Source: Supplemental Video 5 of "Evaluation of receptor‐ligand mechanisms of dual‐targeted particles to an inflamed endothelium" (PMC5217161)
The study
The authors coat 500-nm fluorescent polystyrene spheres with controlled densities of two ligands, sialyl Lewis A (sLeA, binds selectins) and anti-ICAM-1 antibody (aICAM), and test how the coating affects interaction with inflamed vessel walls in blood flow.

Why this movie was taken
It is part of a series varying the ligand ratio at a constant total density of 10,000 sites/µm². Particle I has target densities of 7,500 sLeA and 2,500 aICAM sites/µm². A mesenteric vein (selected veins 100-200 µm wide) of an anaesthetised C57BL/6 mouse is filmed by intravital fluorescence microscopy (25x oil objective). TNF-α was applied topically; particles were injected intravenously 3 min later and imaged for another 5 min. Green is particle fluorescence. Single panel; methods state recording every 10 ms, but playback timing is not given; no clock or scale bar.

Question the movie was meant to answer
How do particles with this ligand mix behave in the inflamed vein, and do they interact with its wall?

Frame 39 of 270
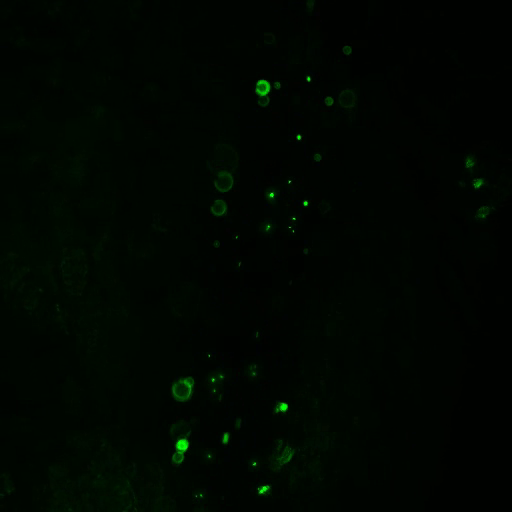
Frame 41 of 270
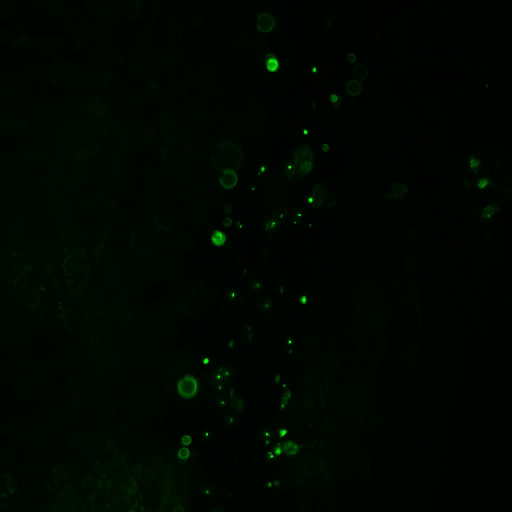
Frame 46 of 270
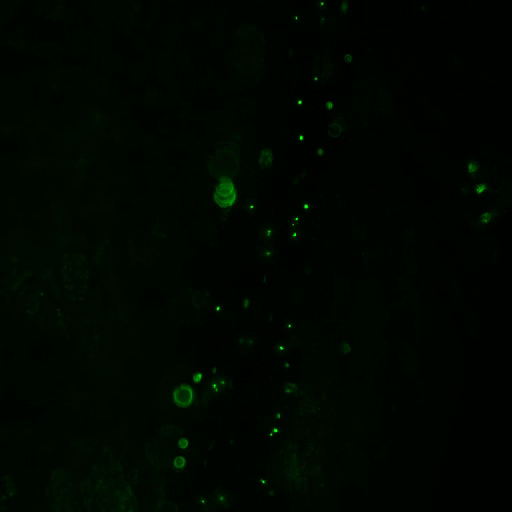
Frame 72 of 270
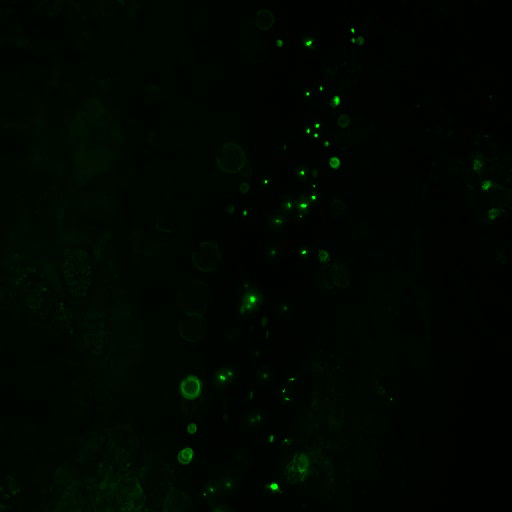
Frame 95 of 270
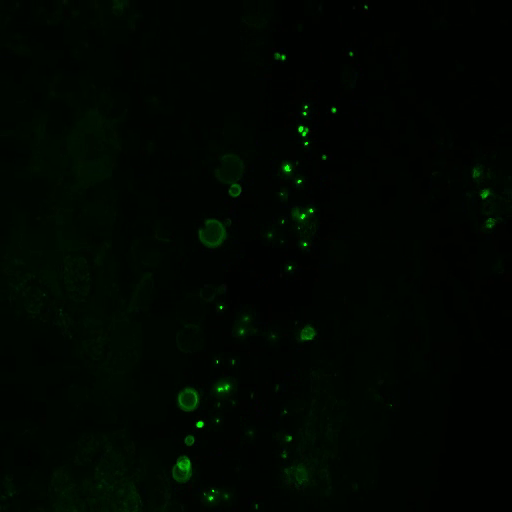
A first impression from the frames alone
One bound particle alternates between near-arrest and slip, with a burst after about frame 102 that slows progressively. Seen: the bright member starts upstream of its neighbour at 39-41, closes part of the gap by about 54, and nearly stalls from about 62 to 100. It then slides quickly past the neighbour between about 102 and 116, and creeps ever more slowly to 270. Neighbour and downstream reference keep a constant spacing, and the shift is almost purely along the vein, so tissue motion does not explain it. The summary describes small steps that slow with time; the sheets suggest two separate relaxations with a plateau between them. The burst begins just after a visitor creeps into contact range at 99-102. Inference: a collision or brief shielding may break load-bearing bonds, after which new bonds form and the grip ages. This would be bond-strengthening creep rather than classical rolling. Alternatives: a crawling leukocyte carrying the particle, a doublet pivoting, or motion of the endothelial surface. Selectin bonds breaking and re-forming under force is established; which ligand acts here is unknown.

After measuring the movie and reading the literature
Beads on a vein wall slip and stop
A bead held on an inflamed vein wall was joined by another bead or clump and then moved downstream in separate slips with near-complete stops; in the same vein 9 of 41 other held objects also slipped downstream this way, so this looks like ordinary stop-and-go adhesion.

What cannot be tested comes first: there is no receptor block, no cell label and no true clock, so the cause of the slips is inferred.

Beads carrying a selectin ligand and an ICAM-1 antibody settle on the wall of an inflamed mouse vein. The first reader saw one held bead nearly stop, burst forward after frame 102 and then slow, and suggested that a collision broke bonds and that the grip then aged.

The motion is real. After drift removal this one object moves from 8.7 px upstream of a fixed neighbour to 25 px downstream, almost purely along the vessel. The neighbour keeps its spacing to other held beads, and the frame strip shows no swap at the burst.

Two points were wrong. The object is not one bead: at frame 66 a rolling object joins and the light rises about threefold and stays up. And the track is a staircase, with slips at 77-81, 99-106, 108-113, about 130, 142-151 and 165-173, and smaller ones later.

The collision idea is not supported. Visitors touch during three slips but not during the two largest, and a circular-shift test gives p of 0.16 to 0.24. One object has little power, so an occasional effect remains possible. Aging is undecided: late slips are smaller, but two late plateaus are flat while two earlier ones creep.

The behaviour is shared. A blind detector found 17 slips on 12 of 42 held tracks in this vein, 15 of them downstream, on 10 tracks; without the reader's object it is 9 of 41. Most of these objects are much dimmer than the cluster, so pick-up is not needed for slipping. Thirty of 42 tracks did not slip. Elsewhere, Particle F gave 5 of 5 slips in one direction, and an sLeA-only movie 39 against 7, though it is crowded; two movies were uninformative. The IgG movie had no slips but only one held track, so it is no control.

The likeliest explanation is ordinary stop-and-go adhesion, long known for selectin beads and reproduced in simulation (PMC2787012). Carriage by an unlabelled leukocyte cannot be excluded. The source paper explains rolling by the fast off-rate of sLeA and plots averages only; it shows no single tracks. By file order this movie is probably Video 6, Particle J.

What is left as new is small: one in vivo staircase of a bead cluster that had picked up a passing bead or clump.

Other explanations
1. Visitor contact triggers slips (reader's idea), about 20% as main cause. For: 3 slips coincide with contact (77-81, 99-106, 165-173). Against: the two largest (108-113, 142-151) do not; contact fills 14% of frames and holds 8.1 of 33.8 px of slip, circular-shift p = 0.16, 0.20, 0.24 at lags 0, 2, 5. One object has little power; an occasional effect stays possible.
2. Progressive bond strengthening, about 20%. For: later slips are smaller (7, 3, 1, 1 px after 141). Against: the largest slip came after earlier stops, and the late plateaus are flat. Not excluded.
3. Carriage by an unlabelled leukocyte or platelet, about 20%. For: turning and micron-sized steps. Against: no cell outline seen, and motion only downstream. Not excluded.
4. Pick-up at frame 66 caused the slips: not supported as a requirement. Objects much dimmer than this cluster also slip: 13 of the 14 slips outside the reader's track plus one bright track near it in peak; that is, 12 of 14 have detection peaks of 6-24 against 45-48 for the cluster, and about 15-17 for this bead before pick-up.
5. Identity swap at 100-112, under 5%.
6. Tissue motion, under 2%.
7. Focus, under 5% before frame 195; possible for the last 1-2 px.

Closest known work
Nearest, opened in passages: PMC2787012, a simulation of selectin-receptor microspheres in shear flow that recreates the jerky stop-and-go motion already reported for selectin-coated microbeads, with pauses mostly held by one loaded bond. Same: pauses and skips along flow. Differs: in silico, single 6-10 micron spheres sampled at 1,000 frames/s. Left as new: only an in vivo example with 500-nm beads on inflamed endothelium, and the pick-up seen once. PMC5668440 (opened in passages): sLeA microbubbles roll, sLeA-plus-antibody bubbles arrest more firmly on platelets in vitro; no single-track staircase in the passages read. PMC5217161 (source, opened): averages of rolling and arrest. Listings only, not opened: PMC5491521 (tethers of bacteria detach and re-attach), PMC7237145 (targeted particles at high shear).

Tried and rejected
Drift and tissue motion; repeated frames, none; identity swap; contact trigger, not significant; log creep against staircase, undecided; pick-up as a requirement, against; IgG as negative control, withdrawn because only 1 held track. First population run gave no output; the second picked up out-of-focus rings and side vessels, so in-vessel counts are used. In s004 and s002 the flow direction is not clear from passing detections, so "downstream" is claimed only for the main movie. Searches for in vivo bead pick-up followed by slip found none in the listings.

